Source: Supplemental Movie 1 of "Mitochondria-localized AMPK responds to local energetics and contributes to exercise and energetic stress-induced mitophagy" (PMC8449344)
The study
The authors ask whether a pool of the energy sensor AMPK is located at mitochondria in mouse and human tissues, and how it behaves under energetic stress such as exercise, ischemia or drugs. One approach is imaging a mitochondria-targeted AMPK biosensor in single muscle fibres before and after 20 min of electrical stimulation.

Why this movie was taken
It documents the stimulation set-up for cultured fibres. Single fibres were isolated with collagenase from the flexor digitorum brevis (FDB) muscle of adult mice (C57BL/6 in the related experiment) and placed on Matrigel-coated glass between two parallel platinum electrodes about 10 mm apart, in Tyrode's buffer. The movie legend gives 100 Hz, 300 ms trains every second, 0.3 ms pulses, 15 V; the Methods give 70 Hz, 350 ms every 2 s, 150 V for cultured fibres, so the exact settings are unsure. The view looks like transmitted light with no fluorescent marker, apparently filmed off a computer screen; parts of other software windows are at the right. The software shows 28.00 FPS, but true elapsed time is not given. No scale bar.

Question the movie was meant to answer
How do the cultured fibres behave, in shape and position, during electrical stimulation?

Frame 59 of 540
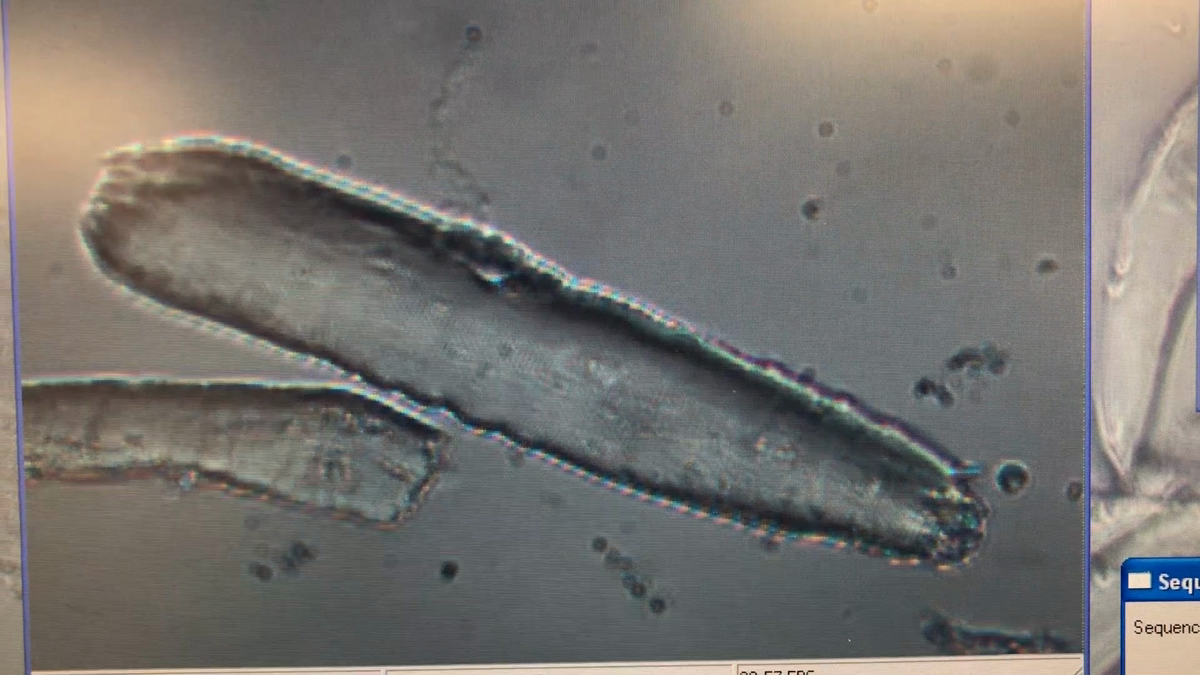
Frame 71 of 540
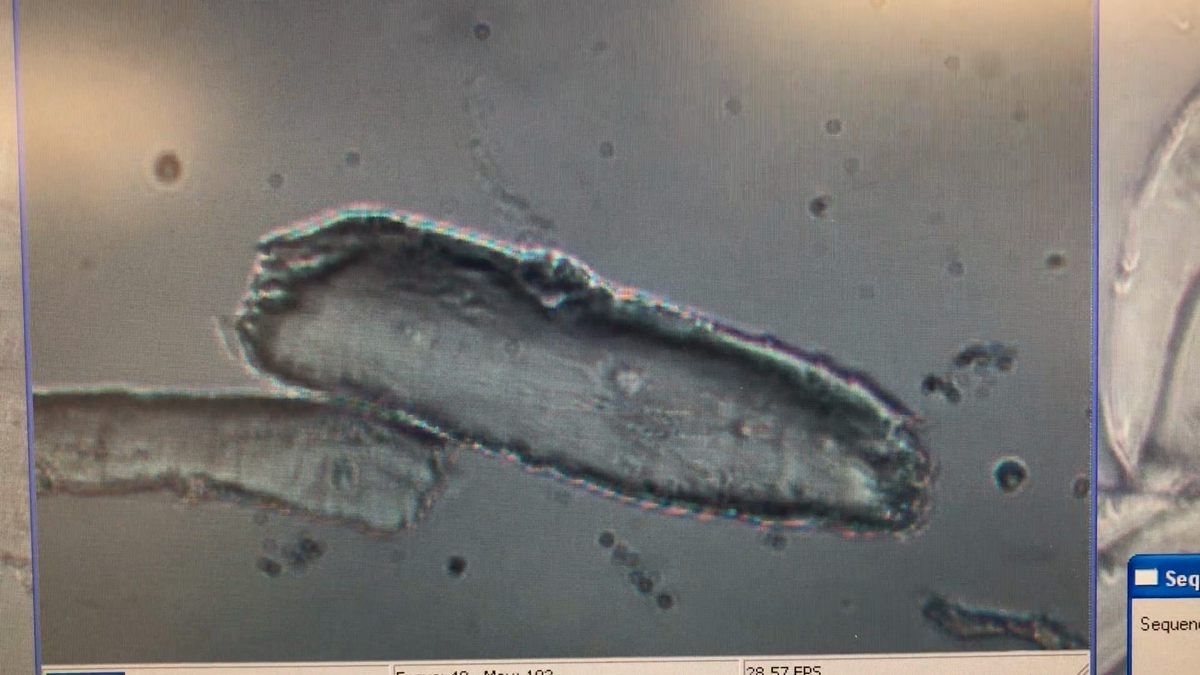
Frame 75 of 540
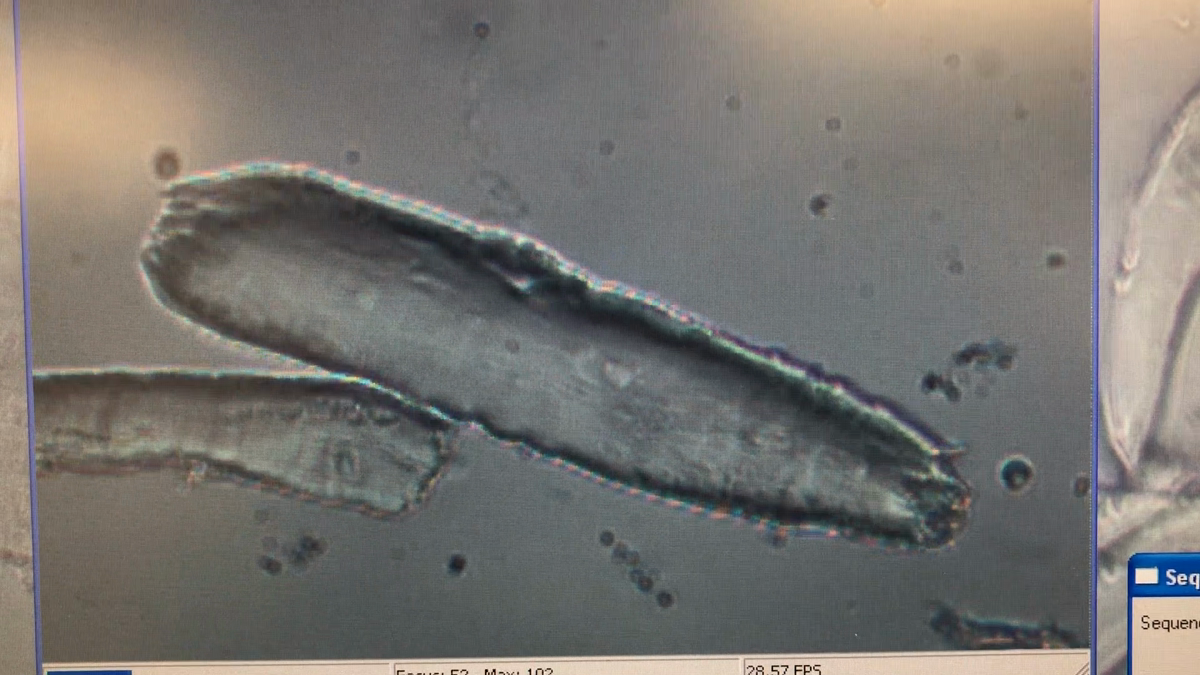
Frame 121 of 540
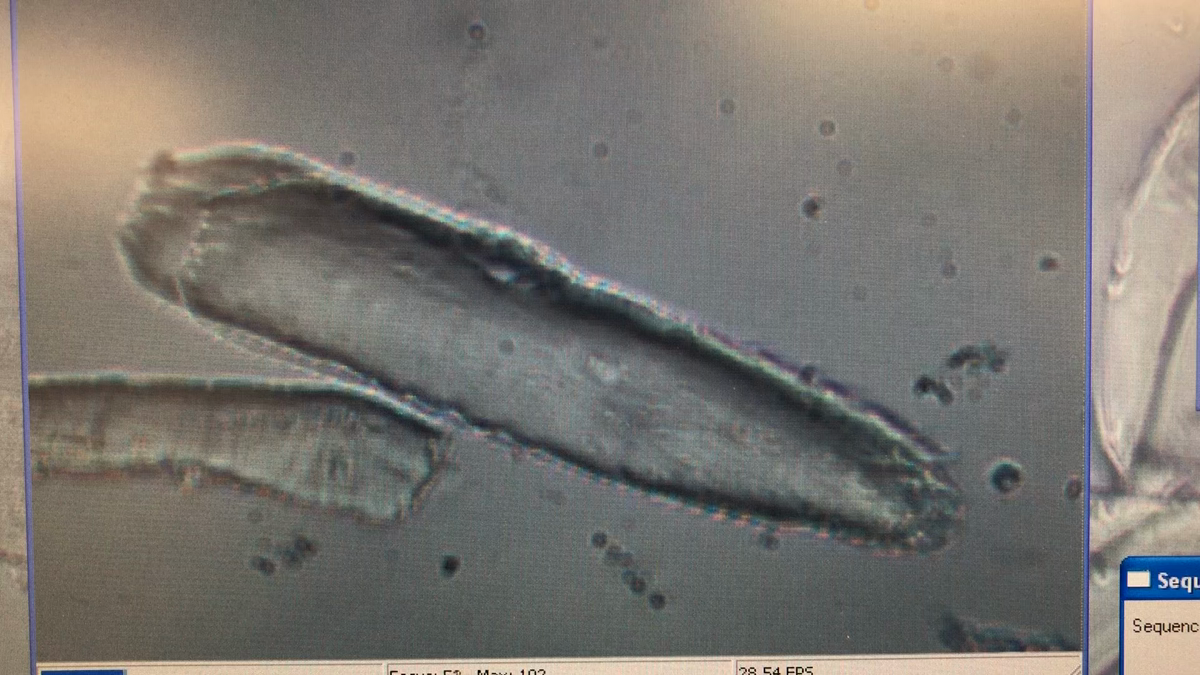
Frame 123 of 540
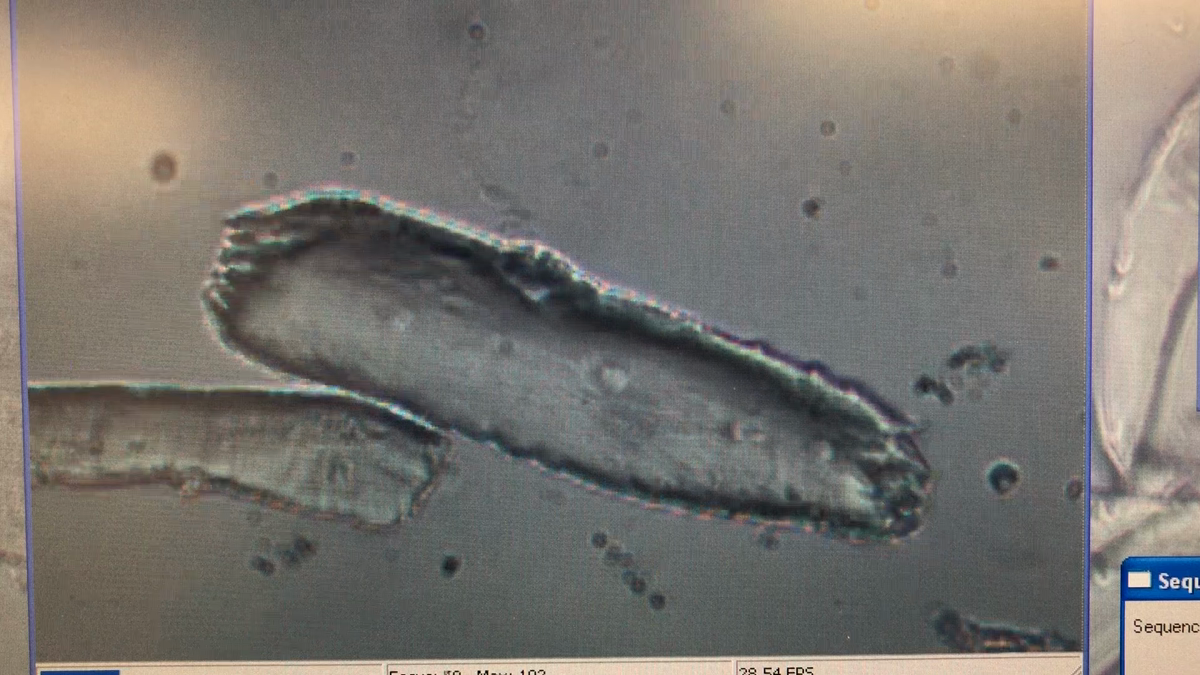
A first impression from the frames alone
The on-screen frame-rate readout may act as a hidden clock, putting the contraction cycle near 2 s. Seen: where legible, the readout is 28.54 or 28.57 around each contraction (frames 71-77, 181-200, 243-262, 305-323, 369-387, 427-446, 489-508) and 28.00 later in each rest (93-108, 216-231, 277-293, 339-354, 400-416, 462-477, 523-539). It already reads 28.54 at frame 181, before the fourth contraction begins, so movement is unlikely to cause the switch. Inference: 28 frames in 1.000 s gives 28.00, and 29 frames in 1.015-1.016 s gives 28.57-28.54. A counter refreshed about once per second would thus pass through two windows, about 2.016 s, per contraction cycle. The 61-frame cycle would then run at about 30 movie frames per second, and the 11-12 frames from onset to release would last about 0.36-0.40 s. That fits the Methods (350 ms every 2 s) better than the legend (300 ms every second). It would turn frame counts into real time, which the background says is missing.

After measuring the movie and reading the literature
On-screen counter dates the twitching muscle fibre
In this one filmed muscle fibre, a frame-rate counter on the screen changes about once a second and shows a contraction about every 2.04 seconds, which fits the paper's Methods and not the movie's own legend of once per second.

First, what could not be tested: the native frame rate of the file, the counter's refresh rule and the stimulator log are unavailable, and there is no second movie. The regular frame counts are seen; the seconds are inferred.

The movie shows one cultured mouse foot-muscle fibre shortening again and again under electrical stimulation, with no stated time scale. The legend says 300 ms every second. The Methods say 350 ms every 2 s for cultured fibres, and give the legend's values to a leg muscle, TA. The first reader proposed that the frame-rate readout on the filmed screen could decide.

The readout alternates between 28.00 and either 28.54 or 28.57. Fifteen timed switches give a refresh every 30.257 +/- 0.012 movie frames; eight contraction onsets give a cycle of 61.25 +/- 0.03 frames. The rhythms are close but not locked: onset trails the switch by 4.1 frames early and 8.8 late. Movement does not drive the counter.

What does one refresh last? A simple count over elapsed time cannot give 28.54 for a window below 806 ms. If the computer clock moves in 15.625-ms steps, which I assume, only a window near one second yields all three values. Two refreshes then take 2.0156 s, the movie runs at 30.02 fps, and the fibre contracts every 2.040 s.

A second argument needs no clock. In 8 of 8 contractions, at both ends of the fibre, shortening has fallen to 90% by 0.20-0.26 of a cycle after onset. The legend's train would fill 0.30 of the cycle, so the fibre would be lengthening while still stimulated. The Methods train fills 0.175, leaving a plausible delay.

Several measurements did not help or went the other way. The two kinds of refresh window are almost equal in length, so single readings are not exact durations. The cycle is 2% longer than 2 s. Tests for a beat and for a 60 fps recording were inconclusive, the latter even with a positive control. A 30-frame keyframe pattern appears in the static panel only. An apparent slowing of relaxation occurs at the left end and not the right, so I do not claim fatigue.

The likeliest reading is that the legend took over the TA schedule by mistake. This corrects a caption; it is not new biology, because the Methods already print the 2-s schedule, and 350-ms tetani at 2-s intervals are used elsewhere. Its use is that frame counts in this movie can be turned into seconds.

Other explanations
R1. The legend is right (300 ms every 1 s): movie at 61 fps, refresh every 0.49 s. For: the legend says so. Against: 28.54 cannot arise from a simple count over less than 806 ms; 8 of 8 contractions re-lengthen before 0.30 of the cycle at both ends. A direct test for a 60 fps recording (alternate-frame modulation) gave power 0.004-0.012. In the positive control a synthetic 60 fps recording gave 0.34-0.97 if recording noise was up to twice the source noise, but only 0.012 at four times. The real noise ratio is unknown, so this test does not decide. Probability 0.04.
R2. Refresh about every 2 s, movie at 15 fps, cycle about 4 s. For: 58/2.032 gives 28.54. Against: no tick-consistent match for 28.57 near 2.03 s, and neither protocol has such a cycle. Probability 0.02.
R3. Contraction causes the switch through image content or computer load. Against: the 28.5x switch comes before onset in 7 of 7 cases with a lag that doubles, and the switch back comes in every rest. Probability below 0.01.
R4. Re-timing in editing. A uniform change would not harm the on-screen clock, because both rhythms are measured in the same frames; regular refreshes argue against local re-timing (scatter 0.18 frame).
R5. The value is smoothed or otherwise processed, so the arithmetic fails. Not tested. Probability about 0.02; the clock-free test would still stand.

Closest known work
Nearest: PMC8449344 itself (opened): states 350 ms every 2 s for cultured fibres, the same cycle within 2%. What is left as new is only that the movie bears out the Methods against its own legend, and a usable time scale.
PMC13115088 (opened; only the abstract passage came back): 70 Hz, 350 ms tetani at 2-s intervals in single mouse soleus fibres. Same protocol; other muscle, force and calcium measured, no video timing.
PMC6060763 (opened, passages; abstract): FDB single fibres, 40 or 50 Hz, 350 ms trains; discusses slowed relaxation in fatigue. Bears only on the side observation.
PMC10197332 (opened, passages): camera-based shortening of FDB fibres, single twitches at 0.2 Hz; not trains.
PMC13765927 (abstract only): road-accident video with undocumented frame timing; different field and method.

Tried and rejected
1. Beat between the ~28.3 fps live image and the ~30 fps recording (predicted 17.3 frames): a weak peak at 17.3 in one live region but also at 17.4 in the static control. Inconclusive.
2. Alternate-frame duplicates of a 60 fps recording: none strong. The positive control works only at low recording noise. Inconclusive.
3. Unequal 28-frame and 29-frame windows: not seen (30.37 vs 30.17 frames).
4. Keyframes every 30 frames: clear in the static panel (16 of 22), absent in live regions. Weak support only.
5. Train length from plateau length: about 0.41-0.53 s at 30 fps; this cannot separate 300 from 350 ms because the delay before re-lengthening is unknown.
6. Side observation, now rejected as general fatigue: at the left end, recovery to 25% lengthens from 18.2 to about 24 frames, but at the right end half-recovery stays at 0.25-0.27 of the cycle with no trend. A local end effect or tracking drift is as likely.

